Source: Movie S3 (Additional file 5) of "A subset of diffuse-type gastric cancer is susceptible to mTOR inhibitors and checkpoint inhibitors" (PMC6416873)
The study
The authors established patient-derived xenograft (PDX) lines from human diffuse-type gastric cancers, grew the dissociated tumour cells in primary culture, characterised them and searched for drugs that suppress their growth.

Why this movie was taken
It is part of the basic description of how the PDX cells look in culture. It shows HGC-20 cells, from a diffuse-type gastric cancer; companion movies show two other PDX lines and two established gastric cancer cell lines. The cells had been maintained for weeks; no drug treatment is mentioned for this movie. PDX cells were generally plated on collagen-treated plastic in serum-free medium. Single panel. The related still images are phase contrast and no fluorescent marker is described, so the green is probably only the colour of the illumination or camera image (not stated). Frame interval, duration and exact culture day are not given; the scale bar is only in a still figure, with no length stated in the text.

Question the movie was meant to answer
How are HGC-20 cells arranged after prolonged culture, and does anything in the field move or change during the recording?

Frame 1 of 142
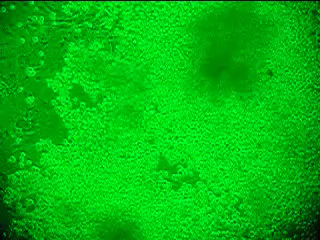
HGC-20 cells, tumour epithelium from a diffuse-type gastric cancer passaged through mice, have packed most of the substrate into a nearly continuous carpet of small, rounded, refractile cells. Diffuse-type cancers commonly lose or weaken E-cadherin adhesion, so their cells tend to invade singly or in loose clusters rather than as glands; growth in culture then depends on attachment to collagen, division, survival and whatever cell-cell contact remains. The movie asks how these cells organise after weeks without reported treatment, and whether anything moves.

Here crowding is high but the carpet is incomplete: cells border irregular bare patches, and toward one side the cover breaks up into single round cells and small clusters. The rounded cells there could be weakly attached, dividing or dying, and one frame cannot separate these. Fine elongated streaks near that sparse zone may be stretched tumour cells or carried-over stroma.

Two broad, blurred dark areas interrupt the cell texture. They could be cell mounds, fluid-lifted domes or floating aggregates out of the focal plane, though an obstruction in the light path is also possible. Movement relative to the carpet would help distinguish these. Contrast presumably comes from refraction, so brightness reports no molecular activity.

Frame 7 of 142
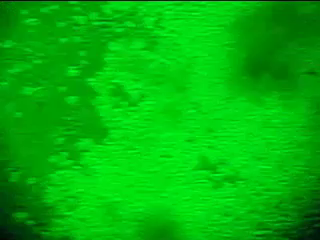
The HGC-20 carpet shows no rearrangement of its own here; the culture is being carried sideways beneath the objective. The cells hold still at first, then carpet edge, bare patches and scattered round cells all shift together by about the same distance, too uniformly and abruptly for migration. The patches keep their outlines, so the sheet neither closes nor tears them, and the larger round cells beside the carpet keep their spacing, suggesting that they are at least lightly held to the substrate or neighbours. Motion blur hides any finer shape change.

Both blurred dark areas travel with the carpet while the dim field corners stay put. That weakens my earlier idea of an obstruction in the light path, unless it is on the dish itself, and makes freely drifting aggregates less likely. Cell mounds, fluid-lifted domes or tethered clumps remain possible; sharp focus on them would be needed to decide.

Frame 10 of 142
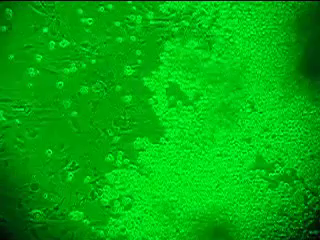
The HGC-20 culture is mainly two arrangements side by side: a crowded sheet of small, tightly apposed cells, and a sparse zone of single round cells and loose clusters. The sideways travel has almost stopped, so individual cells are readable. The sheet's jagged margin and internal gaps keep their outlines after a common shift, so neither migration nor gap closure is visible. That suggests the sheet holds together for now, though whether by cell-cell adhesion or by attachment to the substrate cannot be seen.

Many sparse cells have bright rims, so they are rounded and probably poorly spread; they could be weakly attached, mitotic or dying. A few thin, oblique or curved outlines among them look like flattened cells or fibrous remnants, but the parallel horizontal streaks may be leftover motion blur.

The dark areas stay blurred while the neighbouring sheet sharpens, so motion alone does not explain them. This favours thick mounds, domes or tethered clumps outside the focal plane, though something fixed to the dish remains possible.

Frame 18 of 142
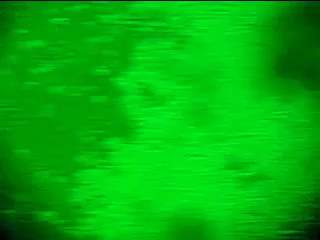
The HGC-20 sheet holds its arrangement while the dish is still, with no visible spreading, gap closure or shedding, but a few loose bodies beside it keep moving. A pale, soft-edged, cell-sized body over the sparse zone swings back and forth by roughly its own width next to a small bright cell that does not move, and a faint ring beside it shifts in the same way. They reverse direction every frame or two, so they are probably loosely tethered or floating cells rocked by medium that is still sloshing after the move, not crawling cells. Most other rounded cells keep their positions, consistent with at least light attachment.

The second dark area, at the lower field edge, also wobbles very slightly, by about a tenth of a round cell's width, while the sheet beside it is steadier. A mark on the dish would not do that, so it may be flexible or raised. The larger dark area is mostly out of view and cannot be judged. I see no clear division or blebbing, but without a known time scale this says little about slower migration or proliferation.

The final abrupt displacement is another move of the dish.

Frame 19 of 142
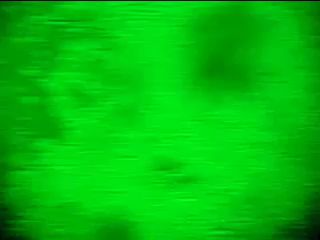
The HGC-20 sheet shows no rearrangement of its own; the dish is still being carried sideways. The sheet margin, the small internal gaps and both blurred dark areas shift together by about the same distance, far too uniformly for crawling cells.

The move has brought the culture back to almost exactly the view at the start, so it serves as a check rather than new ground. The larger dark area, recently cut off by the field edge, again lies well inside the field with streaked, cell-like texture below and on its far side, at its original distance from the gaps. Its base or point of attachment has therefore not been dislodged. That fits a local mound, a fluid-lifted dome or a tethered clump within a crowded culture, as can happen when epithelial cells pile up or pump fluid beneath themselves. It looks paler here probably because it has left the dim field edge, so this is not evidence of thinning or dispersal. Blur hides any division, death or detachment of single cells.

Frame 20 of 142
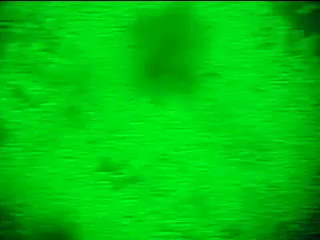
The HGC-20 culture is still being carried sideways, and the cells show no rearrangement of their own. The larger dark area, the pair of small dark gaps in the sheet and the second dark area near the field edge all move together by nearly the same distance, keeping their approximate spacing.

The newly exposed ground shows the crowded cover continuing beyond the larger dark area, with fine cell-like texture close to its flank. One end of that area still meets the field edge, so only its sides and lower end are enclosed. Another dark region is entering at the far corner. It has a notched, sharply stepped border with short bright streaks inside it, unlike the smooth fading edge of the two blurred areas, so it is probably open ground with scattered cells rather than another raised structure. If so, the sheet is bordered by cell-poor ground on both sides. Motion blur still hides single-cell behaviour.

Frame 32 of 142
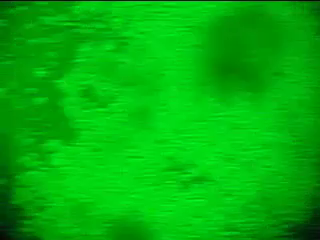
The HGC-20 cells hold a stable, crowded sheet while the dish rests. Its irregular internal gap keeps its outline, with no visible closure, division or shedding. Packing is graded: interior cells are small and tightly apposed, while those near the margin stand out as separate rings in short chains and clusters. Such chains may reflect residual cell-cell adhesion, or simply neighbours sharing substrate. The far corner is indeed a bare patch, with a scalloped cell border and a few isolated round cells. It was either never colonised or lost its cells.

The larger dark area behaves differently from the sheet. For several frames after the dish stops, its upper part shifts slightly to and fro, by a small fraction of a round cell's width, while its darker lower core and the surrounding cells stay almost still. The excursion is small, but it points to a structure fixed at its base and freer above, such as a flexible clump standing up into the medium, rather than a mark on the dish. The medium would still be moving after the stop and is the likely driver.

At the end the dish is carried back, and the first sparse zone returns alongside the same sheet.

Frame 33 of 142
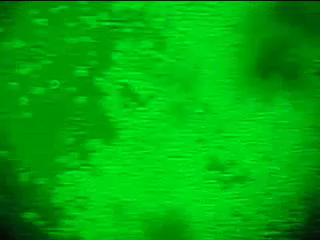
The HGC-20 culture is still being carried back sideways, and the cells show no rearrangement of their own. The sheet margin, its internal gaps and both blurred dark areas shift together by about the same distance, so this is not migration. The larger dark area deepens as it nears the dim field edge, reversing its earlier paling. This supports my reading that those changes come mainly from uneven illumination, not from cells piling up or dispersing.

The sparse zone again holds scattered round cells and small clusters beside an irregular sheet border, so this uneven cover has outlasted the dish movements, with no obvious large-scale detachment.

One round, cell-sized body there keeps a crisp ring while its neighbours are streaked. It may be a loosely held or floating cell that did not share their motion, but a single frame cannot exclude a video effect. The blur hides division, death and small shape changes elsewhere.

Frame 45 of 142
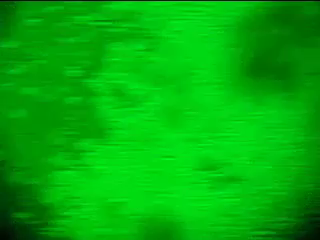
The HGC-20 sheet stays fixed when the dish stops, but several structures attached to it or lying over it swing in the medium. The scalloped margin, the internal gaps and most round cells keep their places, with no clear division, shedding or gap closure. The upper part of the larger dark area, in contrast, rocks to and fro by about half a round cell's width while its lower part moves very little, and the second dark area at the field edge rocks too. The softer-looking patch of cells near the margin shifts by a smaller amount, and it may be only loosely bound to the dish. The swings shrink as the rest goes on, which fits medium sloshing and then calming rather than cells contracting or crawling.

A pale, soft-edged body in the sparse zone swings most, by about two cell widths at first, beside a small bright cell that holds still. The crisp ring seen during the last move reappears as a faint ring next to the network of thin outlines, also swinging, so it is probably a loosely tethered or floating cell.

Both dark areas return after each swing. They are therefore probably flexible masses of cells anchored at a base and partly free above, and a mark on the dish is ruled out; the tightly packed cells blur gradually toward the larger one, as expected if it rises from the sheet. Then the whole culture is carried sideways once more.

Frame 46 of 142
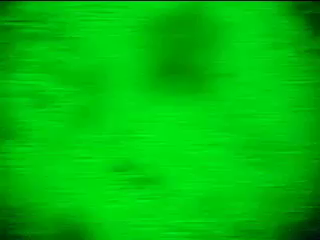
The HGC-20 culture is being carried sideways again, and the cells show no rearrangement of their own. The sheet, its paired internal gaps and both blurred dark areas shift by nearly the same distance, and the sparse zone of single cells has largely left the view. Crawling cells would not keep such uniform spacing.

The larger dark area stays close to its usual position relative to the gaps through repeated moves in both directions. Together with the rocking of its upper part at rest, this suggests a flexible structure that can lean with the medium but does not come away, because its base is held to the sheet or dish. In this blur a small lean cannot be separated from the smearing. It pales again away from the dim field edge, as before, so I see no sign of thinning.

Fine, streaked texture on its far side suggests that crowded cover continues there, while the dark upper corner beyond may be the bare patch returning. Blur hides single-cell behaviour.

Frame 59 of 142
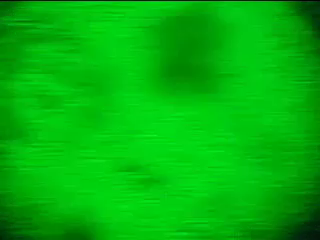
The HGC-20 sheet keeps its arrangement through another rest, but the larger dark area sways before it settles. Just after the dish stops, its upper part leans one way, then the other, by about half a round cell's width, changing outline from frame to frame while the darker lower core stays nearly fixed; the swings then mostly become smaller. That is how a soft, frond-like mass of cells would behave if it were rooted in the sheet and free above, pushed by medium still moving after the stop. A firm, flat mound would not lean like this.

The dark corner I suspected is indeed the bare patch: its ragged border and the islands and chains of cells beside it hold their places, as do most of the scattered round cells. I see no clear division, shedding or gap closure. Cells bordering this open ground mostly remain compact and bright-rimmed. In many epithelia, cells at a free edge flatten and extend lamellipodia, so these cells probably spread weakly on the substrate, although thin protrusions could escape detection here.

The dish then carries the culture back toward the first sparse zone.

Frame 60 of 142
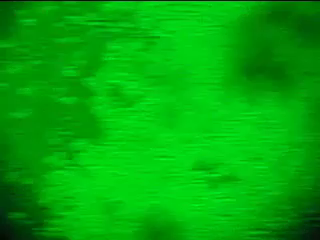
The HGC-20 culture is still being carried back sideways, and the cells show no rearrangement of their own. The paired internal gaps, the larger dark area and the second one at the lower field edge move together by nearly the same distance, so cell migration does not explain the change.

The first sparse zone returns with its indented sheet border and scattered single cells, now smeared into short streaks. Repeated dish movement has therefore not visibly stripped large parts of the sheet or swept this zone clear, which suggests that many cells are at least lightly held to the collagen-treated surface or to neighbours. It does not measure adhesion strength, and losses of single cells would be missed in this blur.

The larger dark area darkens again near the dim field edge, repeating the earlier illumination effect, so I see no evidence of swelling or thickening. It has swayed after each clear stop and yet is still in place beside the gaps, so its base has withstood the repeated moves.

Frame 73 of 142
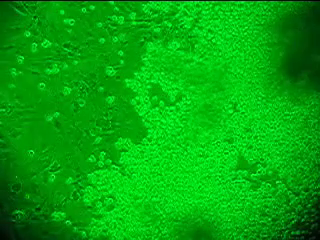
The HGC-20 sheet is at rest again and keeps its arrangement, while the loose parts of the culture swing and then settle. The scalloped sheet margin, the internal gap with round cells lodged inside it and most scattered single cells hold their places. I see no clear division, shedding or gap closure, so any growth or crawling is too slow or too subtle to show here. In the sparse zone, the pale body and the ring beside the thin outlines swing again, at first by about a cell width or more, and the ring becomes crisp as it settles. The visible part of the larger dark area and the second dark area rock most just after the stop and are nearly still by the end, consistent with calming medium.

The sheet is not uniform inside. Next to the gap, a patch of cover looks softer than the finely grained cells around it, and it rocks in place by up to about a fifth of a round cell's width while the gap edges do not move. Those cells are therefore probably raised or only loosely attached, which would fit uneven thickness in a long-crowded culture.

Some parallel streaks in the sparse zone persist throughout this rest, so my earlier reading of leftover motion blur is less likely; fibres, stretched cells, surface scratches or video residue remain possible.

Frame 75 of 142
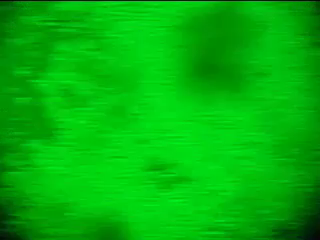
The HGC-20 sheet keeps its arrangement while the dish is carried sideways again. After the rest, the indented margin, the internal gaps and both blurred dark areas shift together by nearly the same distance within two frames, too uniform and abrupt for crawling cells, and the sparse zone is largely carried out of view.

The softer patch near the gap travels with the surrounding cells and stays slightly darker even when blurred, so it belongs to the culture rather than to the optics. Since it also rocked at rest, cells there are probably raised or loosely piled on their neighbours.

The larger dark area shows a darker lower core and a paler upper part, with streaked, cell-like texture on its far side. The core lies where the structure moved least at rest, so it may be the thicker, anchored base, with the paler part the freer end; uneven illumination could contribute to the difference. Its paling overall repeats the earlier field-edge effect. Blur hides division, death or detachment.

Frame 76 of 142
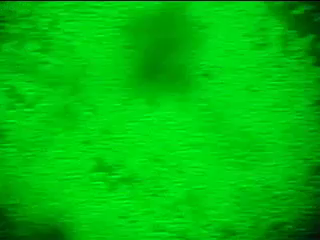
The HGC-20 culture is still being carried sideways, and the cells show no rearrangement of their own. The paired internal gaps, the softer patch and both blurred dark areas all move by nearly the same distance, and shorter streaks suggest the dish is slowing.

The larger dark area keeps its darker lower core and paler upper part although it now lies under a different part of the illumination. That weakens my caution that uneven lighting produced this pattern and favours a real difference in thickness or density, as in a clump of cells with a dense base and a thinner, freer end.

Cell-like texture and a small dark spot lie close against its far flank, so crowded cover probably continues from there to the bare patch, whose ragged border is reappearing. The second dark area deepens as it enters the dim corner, so this is no sign of growth. Blur still hides division, death or detachment.

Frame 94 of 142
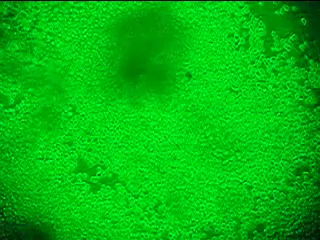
The HGC-20 sheet comes to rest and again keeps its arrangement, with no visible division, shedding or gap closure. The ragged bare patch, its chains of bright-rimmed cells and the internal gap all hold their outlines. The upper part of the larger dark area swings once by about a quarter of a round cell's width just after the stop, then becomes almost still, while its base hardly moves. This quick settling again looks like a flexible mass responding to the medium, not active movement.

At rest, a thin seam can be followed from one end of the gap between the packed cells toward another small break. Neighbours there are probably poorly joined, which would fit the weak adhesion common in diffuse-type cancer, but a nearly closed gap or a mechanical crack would look the same, and it does not widen or seal.

The softer patch appears as two blurred, darker areas among sharp cells, as expected for raised cells or material above them. Faint grain within the larger dark area suggests that cells lie there too, though video compression may create some of it. The dark spot beside it stays focused and fixed, perhaps a dead cell, debris or a tiny hole.

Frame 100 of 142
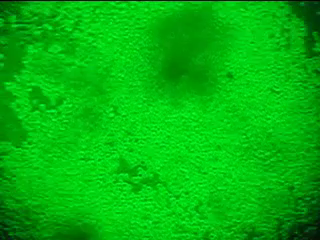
The HGC-20 sheet still shows no rearrangement of its own. After a brief rest with only slight drift, the dish is carried back toward the first sparse zone, starting gradually, so cells stay readable for part of the move. The internal gap, both blurred dark areas and the small dark spot travel together by about the same distance. The spot keeps its place beside the larger area, so it is probably held in the sheet or on the dish, as a dead cell, lodged debris or a tiny hole would be.

The thin seam beside the gap does not visibly open, so even if cells are poorly joined there, this gentle handling does not pull them apart.

A small bright notch between two lobes of the larger dark area, with faint flecks above it, moves with that area. This weakens my suggestion that its internal grain comes from compression, and favours a lobed, attached clump of cells over a smooth fluid-lifted dome. During this slower start I see no obvious lean of its upper part, which fits a structure that sways mainly when the medium is jolted.

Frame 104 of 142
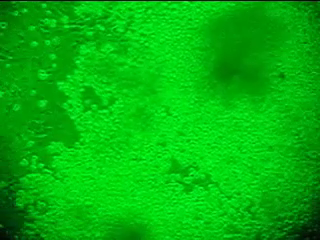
The HGC-20 culture keeps its arrangement while the dish is carried slowly and steadily back toward the sparse zone. The internal gap, its thin seam, the softer patches, both blurred dark areas and the small dark spot advance together by about the same distance, so no cells are rearranging on their own.

This slower move leaves single cells readable. Those returning to view in the open ground are mostly isolated bright-rimmed rings, with a few pairs or small clusters, and they travel with the sheet margin without trailing or tumbling. Most are therefore probably held at least lightly to the substrate, although they remain rounded rather than spread. The large ring-like profile at the sheet's lower edge is also present again, so it is a lasting structure, perhaps a swollen cell or small cluster.

Within the larger dark area, a faint ring-shaped fleck and the bright notch move with it, which further supports real internal structure, probably piled or clumped cells.

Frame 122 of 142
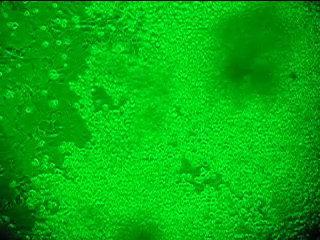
The HGC-20 sheet settles back into rest with its arrangement intact, and I see no division, gap closure or tearing, but the loose parts of the culture swing together as the medium calms. One round cell in the sparse zone shifts back and forth by nearly a whole cell width, mostly along the sheet margin, while most rings around it hold still. A second round cell nearer the upper edge, several cell widths away, moves in step with it, and so, by smaller amounts, do the softer patch in the sheet and the upper part of the larger dark area. The swings fade to about a tenth of a cell width by the end. Structures so far apart would share such a rhythm only if something common drove them, so residual flow in the medium is the likely cause, and active crawling is very unlikely.

The responses sort the culture by attachment: packed sheet cells and most sparse rings are held, a few single cells are loose, and the softer patch and the larger dark area are anchored but flexible. The lower part of the dark area barely moves, as expected of a rooted base.

Near the margin, a small network of thin, angular outlines keeps its shape on the open ground. These look like flattened, spread cells, or perhaps the remnants of dead ones, so the ground there is not entirely bare.

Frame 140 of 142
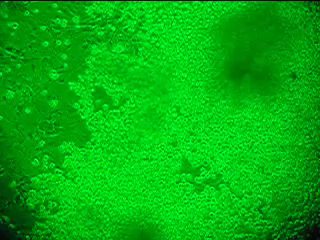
The HGC-20 culture stays at rest and keeps its arrangement: a crowded sheet beside open ground with mostly rounded single cells. The sheet margin, both internal gaps, the thin seam and the angular outlines stay in place, with no visible division, shedding or closure.

The loose cells, the softer patch and the upper part of the larger dark area have now almost stopped swinging together, with only a slight residual tremble in the loose cells. Motion that appears when the dish is jolted and dies away when it is left alone is passive: the cells are not driving it, and the flexible structures relax back to the same position each time. One round cell changes abruptly from a ring to a fuller bright spot as the whole picture sharpens at once, so this is a video effect rather than a change in the cell.

Across the movie so far, the culture appears attached in large part, but neither viability nor growth can be judged from this recording. The larger dark area best fits a flexible clump of cells rooted in the sheet, although its cellular make-up is not shown.

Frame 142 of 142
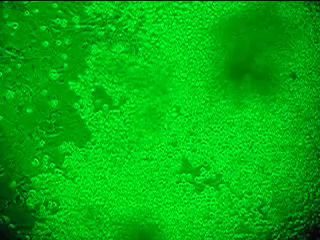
The HGC-20 sheet stays at rest, but the loose cells in the open ground beside it are nudged once more. The round cell that had settled shifts toward the sheet and along its margin by about half its own width, then comes back, while most rings and the angular outlines around it hold still. The second loose cell nearer the upper edge makes the same smaller excursion and return, in the same direction and at the same moment. A shared nudge from residual flow or vibration explains this better than crawling, which would not be synchronised or reverse so quickly. The soft, ringless look of the first cell would fit a position slightly above the focal plane.

The sheet margin and internal gaps do not change, and the softer patch and upper part of the larger dark area move only marginally. Over this recording, then, HGC-20 forms a stable crowded sheet carrying flexible, rooted masses, beside sparse, mostly held round cells. Apart from the dish being moved, the clear motion is passive swaying of these masses and of a few loose cells after each jolt. The loose cells are too few to describe the adhesion of the whole population.

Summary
HGC-20 cells grow as a crowded sheet of small, tightly apposed cells, broken by irregular gaps and bordered by open ground with mostly rounded single cells, pairs and loose clusters. In such cultures, this layout would depend on attachment to collagen, residual cell-cell adhesion, division and survival, none of which was measured here. Blurred dark masses rise from the sheet. The sheet was already established at frame 1, and its scalloped margin and internal gaps are still recognisable at frame 142. The dish was carried sideways repeatedly (around frames 5-9, 17-21, 30-34, 44-48, 57-62, 73-77 and 93-106), taking sheet, gaps and masses with it, so this was not migration. After most stops, while the sheet stayed still, the upper part of the larger dark mass swayed, by up to about half a round cell's width or slightly more (frames 22-27, 36-44, 49-57, 62-73, 78-90 and 107-122), while its lower part moved much less. The second dark mass, a softer patch of the sheet and a few loose cells also rocked. The swaying died away at rest (frames 123-139). I saw no clear division, closure, spreading or shedding. Times are frame numbers only, because the real interval is unknown.

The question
The movie answers this for short times. The arrangement is a nearly continuous sheet with gaps, beside sparse round cells (frames 1 and 142) and a second, ragged bare patch (frame 94), with flexible masses rooted in the sheet. Captions of the companion movies, from two other xenograft lines and two established cell lines, describe kelp-like structures, and a mass fixed at its base and swaying above fits that description. As for movement, the dish is moved by hand or stage, and the masses, the softer patch and the loose cells then sway passively. Two loose cells, the patch and the larger mass moved in step in frames 107-122, which points to the medium as the common driver. I saw no convincing active cell motion. Without a time scale, slow crawling or growth cannot be excluded, and the movie cannot show how the masses developed over weeks.

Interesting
1. The larger dark mass is anchored low down and free above (frames 49-57 and 107-122), so some cells apparently cohere into a soft frond-like structure although diffuse-type cancers often have weak adhesion. This could be multilayered growth peeling into the medium, or an attached clump held together by matrix or mucus. Ripples on the medium can also bend light and shift an out-of-focus image, but loose cells in fair focus move in step, which makes this less likely as the only cause. Confidence is moderate to high for the swaying and low for its composition. Side-view or confocal sections with nuclear, viability, E-cadherin and matrix stains would test this.

2. A softer patch inside the sheet rocks by up to about a fifth of a round cell's width while the gap edges stay fixed (frames 36-44 and 62-73). It may be sheet that is lifting or piling up, perhaps an early stage of such a mass. Confidence is moderate for the motion and low for the stage. Imaging the same patch over days would test this.

3. A few round cells swing while most neighbours hold still, by about two cell widths at most (frames 34-42, 62-73, 107-122 and 141-142), and cells facing open ground stay mostly compact. The loose cells could be shed, dying or weakly attached but living. Confidence is high that the motion is passive and low about their state. Controlled flow, then collecting, staining and replating loose cells, would test this.

